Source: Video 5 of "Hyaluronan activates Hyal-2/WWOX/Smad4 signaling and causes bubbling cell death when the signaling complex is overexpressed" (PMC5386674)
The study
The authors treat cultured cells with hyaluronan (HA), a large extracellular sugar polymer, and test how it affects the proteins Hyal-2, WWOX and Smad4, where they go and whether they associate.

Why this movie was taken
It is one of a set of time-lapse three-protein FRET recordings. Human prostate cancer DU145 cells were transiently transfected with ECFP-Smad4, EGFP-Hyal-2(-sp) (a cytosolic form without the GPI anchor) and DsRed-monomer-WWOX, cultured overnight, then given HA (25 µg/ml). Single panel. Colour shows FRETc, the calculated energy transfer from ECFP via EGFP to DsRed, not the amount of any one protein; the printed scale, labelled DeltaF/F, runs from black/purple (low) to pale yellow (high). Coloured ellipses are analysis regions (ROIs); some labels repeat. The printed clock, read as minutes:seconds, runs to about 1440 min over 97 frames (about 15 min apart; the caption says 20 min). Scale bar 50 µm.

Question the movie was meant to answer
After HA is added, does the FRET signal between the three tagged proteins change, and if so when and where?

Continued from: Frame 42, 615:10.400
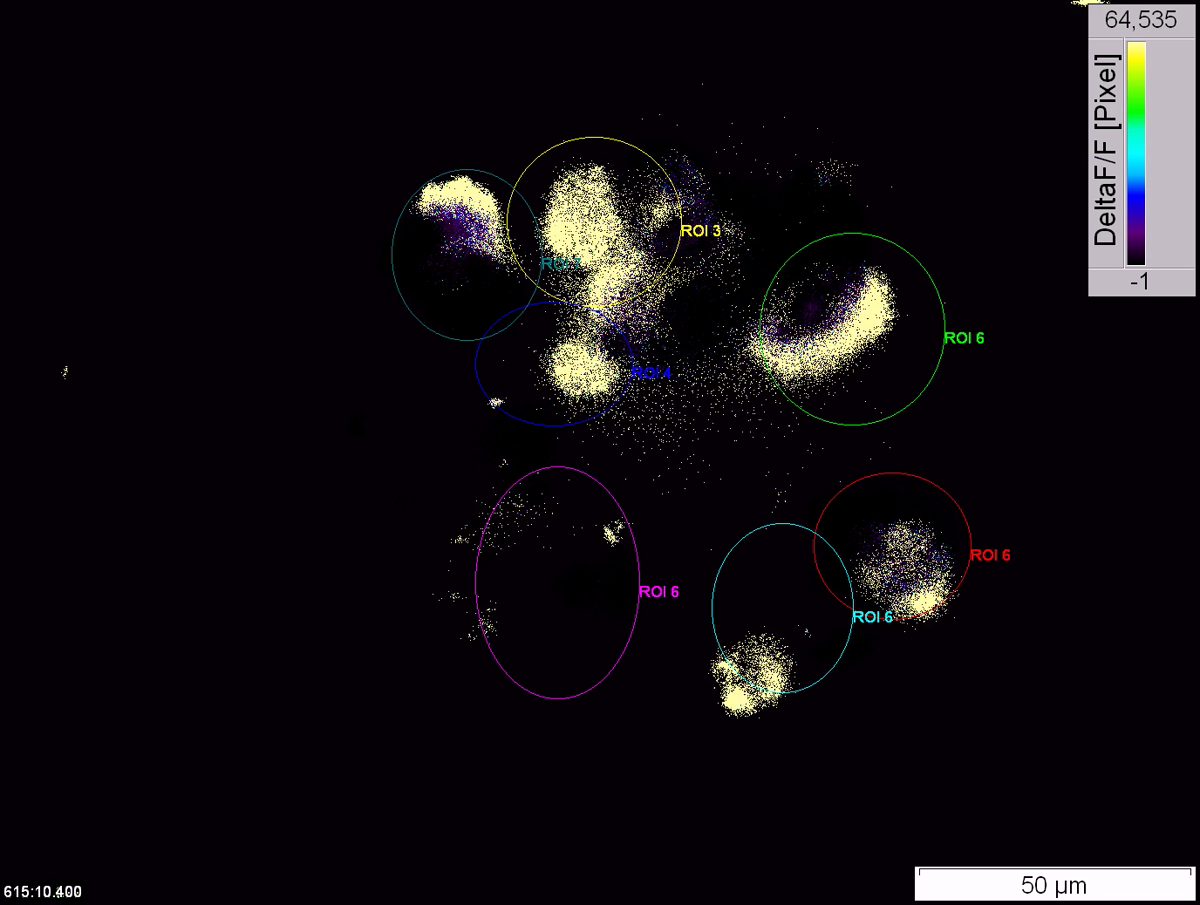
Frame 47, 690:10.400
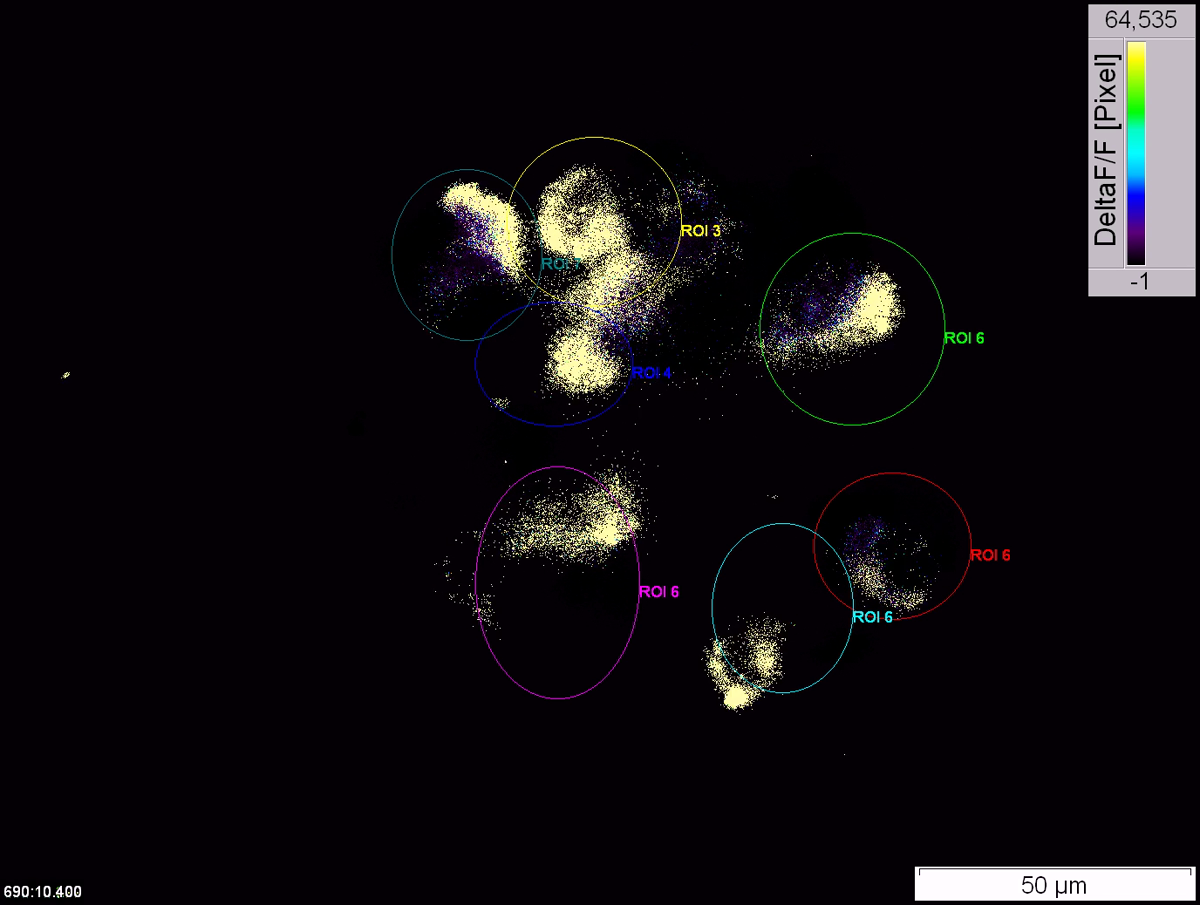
Loosely attached DU145 cells swing over an empty site, so the sudden FRETc there is an arrival rather than a silent resident switching on. Through 660 minutes the site has little more than a small spot, which lies on a debris particle in the companion bright-field view; by 675 a band appears beside it, then thickens around it by 690. In that view the ground is bare until floating, out-of-focus cells sweep across it between 645 and 675. Smad4/Hyal-2/WWOX may be associated in these cells, but the timing reports their position and height.

The crescent-bearing pair loses its earlier gain: its saturated area halves between 660 and 675 as the arc withdraws from the end facing the settled cells and contracts to the far pole. Thin-edge retraction could do this, and a focal shift probably contributes, since fixed debris changes sharpness over these views. The large upper cell hollows into a ring, perhaps cytoplasm surrounding a nucleus. A clear bubble about 11 µm across sits beside it without matching FRETc.

The lowest cell moves about 9 µm toward the other cells by 645, then returns as a U shape, so my suggestion that it was travelling away was premature. Its former partner fades.

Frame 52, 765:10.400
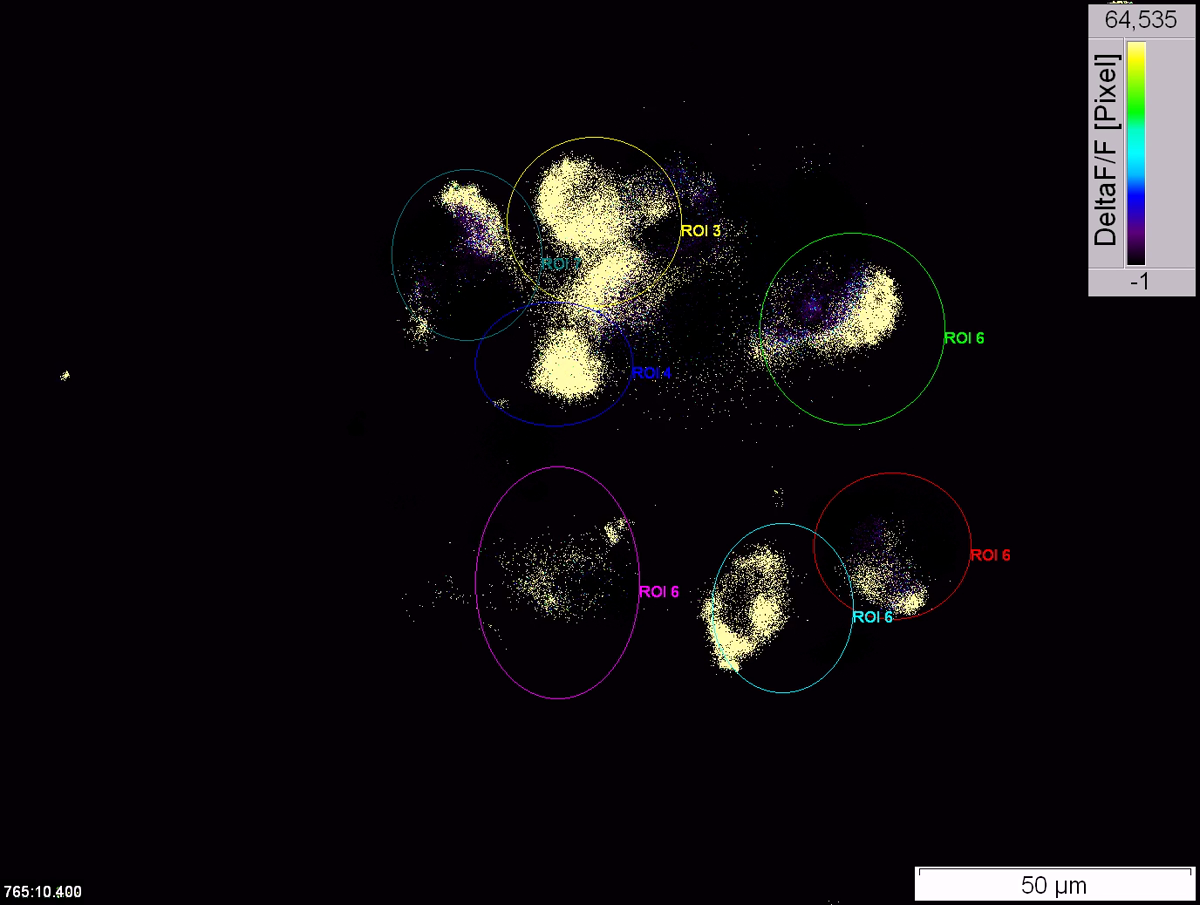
A shifting focal plane probably drives much of the rise and fall in FRETc, so it cannot be read as a Smad4/Hyal-2/WWOX complex forming and dissolving. The newly arrived cells' band falls to almost nothing but the debris spot by 705, returns through 735, then gives way to a thin, diffuse patch by 765. The crescent-bearing pair does the opposite, brightening at 705, dimming by 735 and recovering its thick arc by 765. In the companion bright-field view fixed debris is sharper at 720 and 735 than at 705, while the arrivals stay blurred, apparently above the attached cells. The large upper cell opens into a C and refills.

The lowest cell breaks into sparse patches, then forms a closed ring roughly 10 µm back toward the other cells, probably cytoplasm respreading around a nucleus. The compact patch alone stays dense throughout. The leftmost cell's cap shrinks. The clear bubble beside the upper cell, still present at 705, is gone by 735 in the companion view, having burst or detached, with no matching FRETc change.

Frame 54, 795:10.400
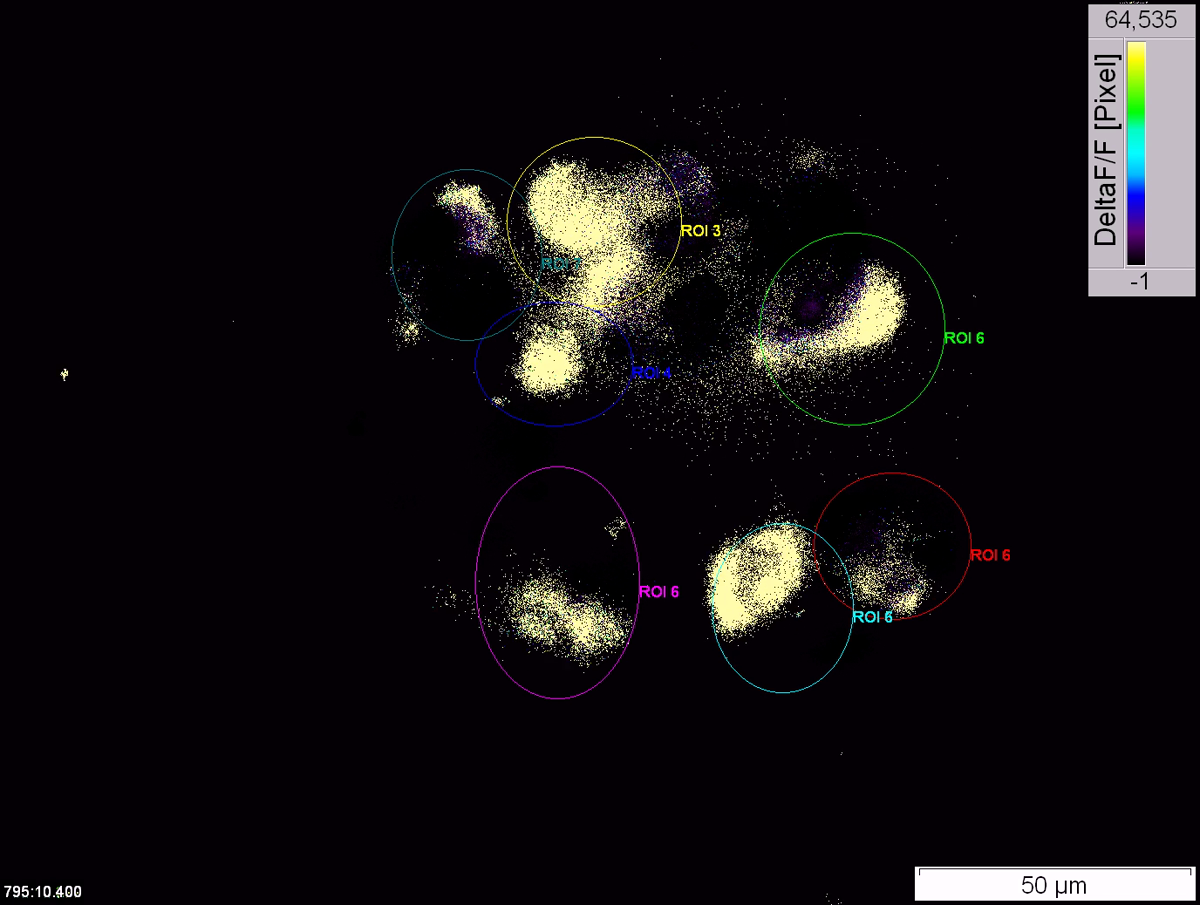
Several DU145 cells gain FRETc together, and the largest gain comes as the floating cells move down toward the focal plane. The late-arriving signal rebuilds from a sparse patch to two dense lobes by 795, on ground opposite its earlier band, while the debris spot fades. In the companion bright-field view the blurred cells swing over that ground and sharpen between 765 and 795. Arrival and focus explain this better than one Smad4/Hyal-2/WWOX complex growing in place, though association within these cells is possible.

The lowest cell withdraws its trailing point, moves about 6 µm toward the other cells and thickens its ring, probably by contracting and rounding around its nucleus. The crescent-bearing pair extends its arc toward the settled group. Faint scatter also increases around a dark oval between these cells, perhaps thin cytoplasm of a weak responder or background. Such a partly shared rise could reflect signalling, but also a field-wide imaging change. The compact patch shifts about 3 µm, so even this settled cell is not fixed.

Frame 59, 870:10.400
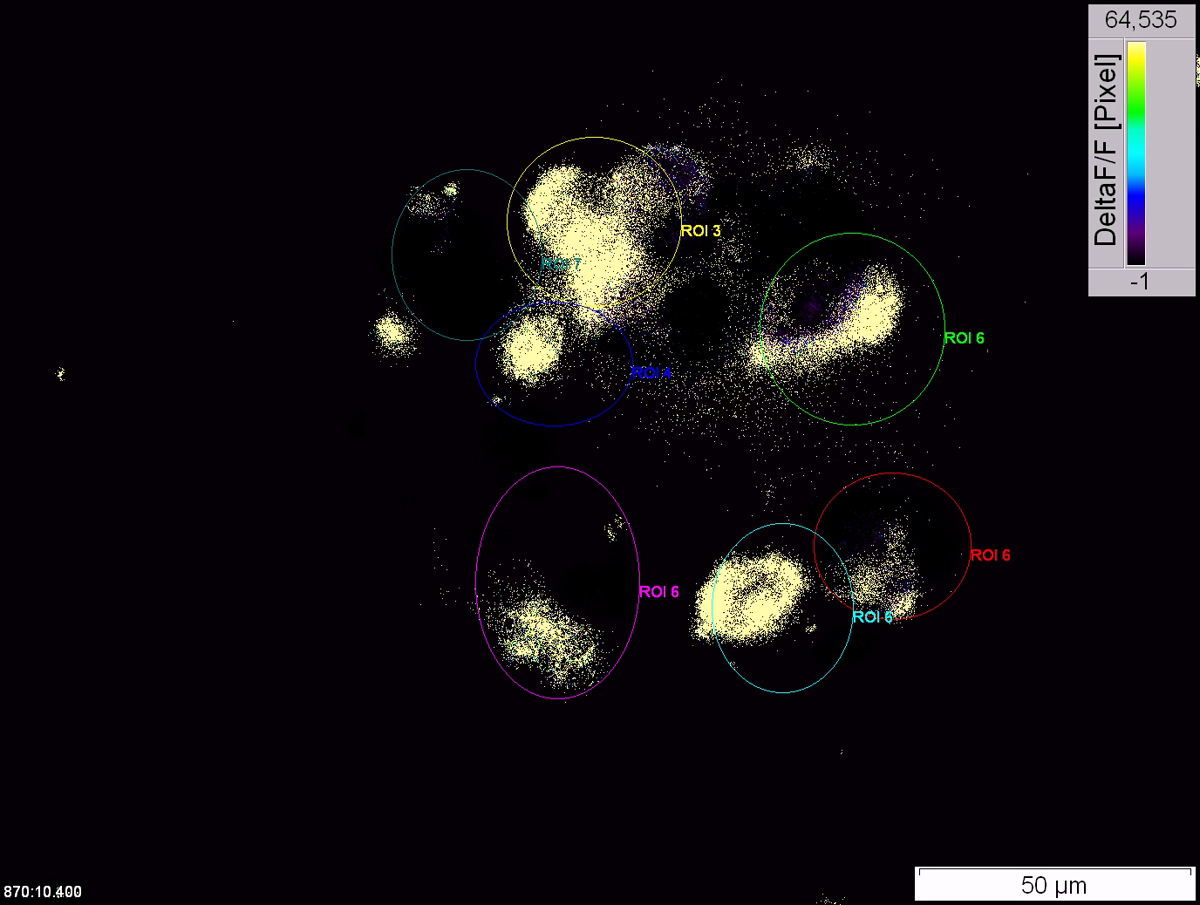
The leftmost DU145 cells break down, so signal that seems to swap poles belongs to the remnants of different cells. The upper patch thins to specks by 840 minutes, while a sparse spot roughly 25 µm away becomes a dense body about 7 µm wide by 855 and holds. In the companion bright-field view a swollen upper cell collapses between 810 and 840 and its signal-bearing neighbour shrinks toward debris. The dense body sits on a granular remnant where the lower cell had emptied earlier. Tagged proteins may be crowded into this condensing remnant, so its FRETc need not mean Smad4/Hyal-2/WWOX association polarised within a living cell.

The lowest cell keeps its ring, but its long axis turns and it shifts about 4 µm, probably as it crawls or changes shape around its nucleus. The late-arriving cells' lobes slide roughly 6 µm farther from the debris spot and flicker without net gain. The compact patch drifts another 4 µm.

The shared rise I noted at 795 does not continue: the crescent-bearing pair's thick pole narrows slightly.

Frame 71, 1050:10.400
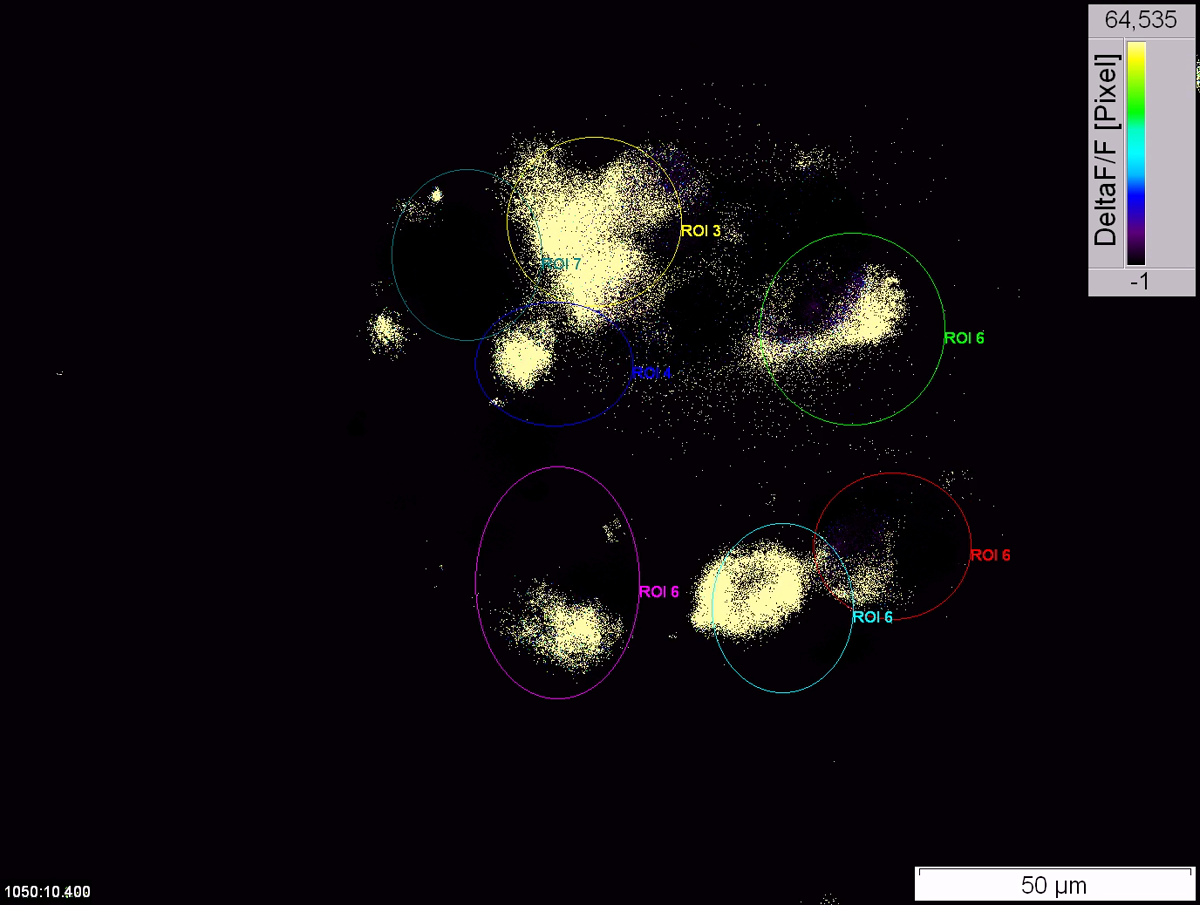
The lowest cell's former partner balloons and probably dies, while FRETc reports only a slow fade. In the companion bright-field view this DU145 cell stays a smooth, swollen sphere until about 990 minutes, then expands into a thin, pale sphere roughly 30 µm across by 1035. Its FRETc stays in the residual body beside the balloon, and its saturated area falls by about half over the three hours. Earlier work describes hyaluronan driving overexpressed Smad4/Hyal-2/WWOX to bubbling death, with a bubble released from the nucleus (PMC5864757); the origin of this balloon is not shown.

The late-arriving cells' two lobes form a ragged loop, then from about 960 the lobe farther from the lowest cell thins while the nearer becomes a dense mass, moving the signal's centre about 5 µm. The large upper cell fills the notch between its lobes by about 960 and spreads outward, probably by flattening or extending an edge; rising tag expression may add to this. The compact patch's dense core shrinks toward its outer side. The lowest cell keeps its ring almost in place, around a smooth oval in the companion view that is probably its nucleus and holds less FRETc. The crescent-bearing pair keeps its arc.

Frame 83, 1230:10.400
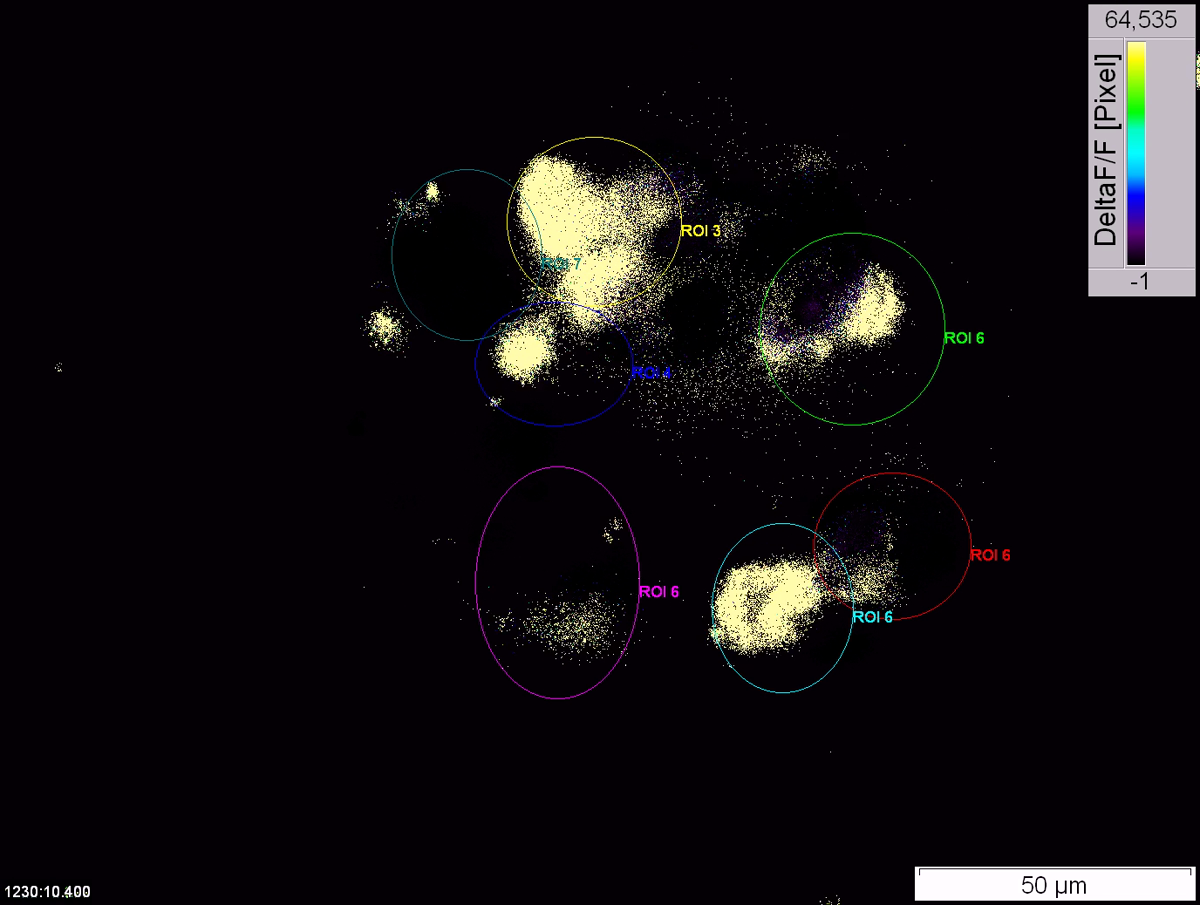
The late-arriving DU145 cell lifts out of focus, which explains why it loses nearly all its FRETc. It gathers into a denser patch through 1170 minutes, thins by 1200 and is sparse by 1230, with no matching bright area nearby. In the companion bright-field view its outline blurs steadily and is least sharp at 1230, while fixed debris stays sharp, so this cell rose rather than the whole field defocusing. Dissociation of Smad4/Hyal-2/WWOX is not needed to explain the loss.

The large upper cell condenses its outer lobe into a dense, smooth-edged mass from 1110 to 1140 minutes while its opposite lobe thins and stays thin, probably by contracting cytoplasm to one side. The crescent-bearing pair slowly loses the middle of its arc, leaving a thick far pole, which lies over one cell of the pair, and small patches toward the settled group. The lowest cell reshapes mostly after 1200, rounding its trailing end and shifting about 4 µm toward its former partner. Other cells' signals hold as the late-arriving cell's fades, arguing against a field-wide loss.

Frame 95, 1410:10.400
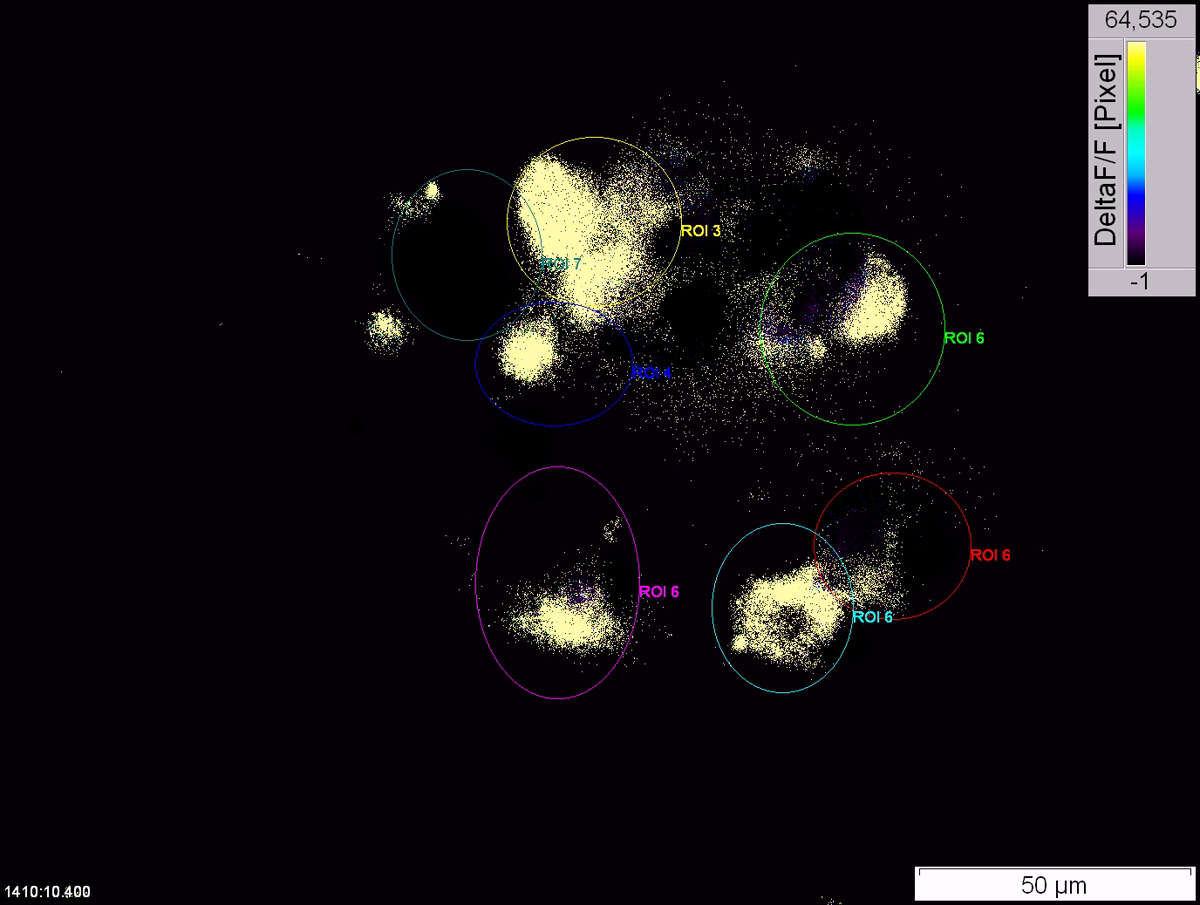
The late-arriving DU145 cell settles back into focus and its FRETc returns, so the near-total loss at 1230 minutes reflected its height. Its sparse patch thickens by 1260, spreads into an irregular triangle by 1320, then contracts into a denser mass by 1380; in the companion bright-field view its outline sharpens again, most clearly by 1290. A low-scale spot inside it lies on ground that held starting signal at 30 minutes, so the local baseline shapes the apparent association.

The lowest cell fills its ring into a solid oval by 1290, then reopens it from 1320 to 1410. Rounding could spread cytoplasm over its nucleus; brief nuclear Smad4/Hyal-2/WWOX entry cannot be excluded without a nuclear marker. After 1380 it moves about 3 µm toward its former partner. By 1410 the companion view shows vigorous bubbling of its surface around the dark centre, so the cell is probably dying rather than respreading.

The settled cells largely hold. Nearly a day after hyaluronan, FRETc persists in some cells and cell remnants, but without a shared response.

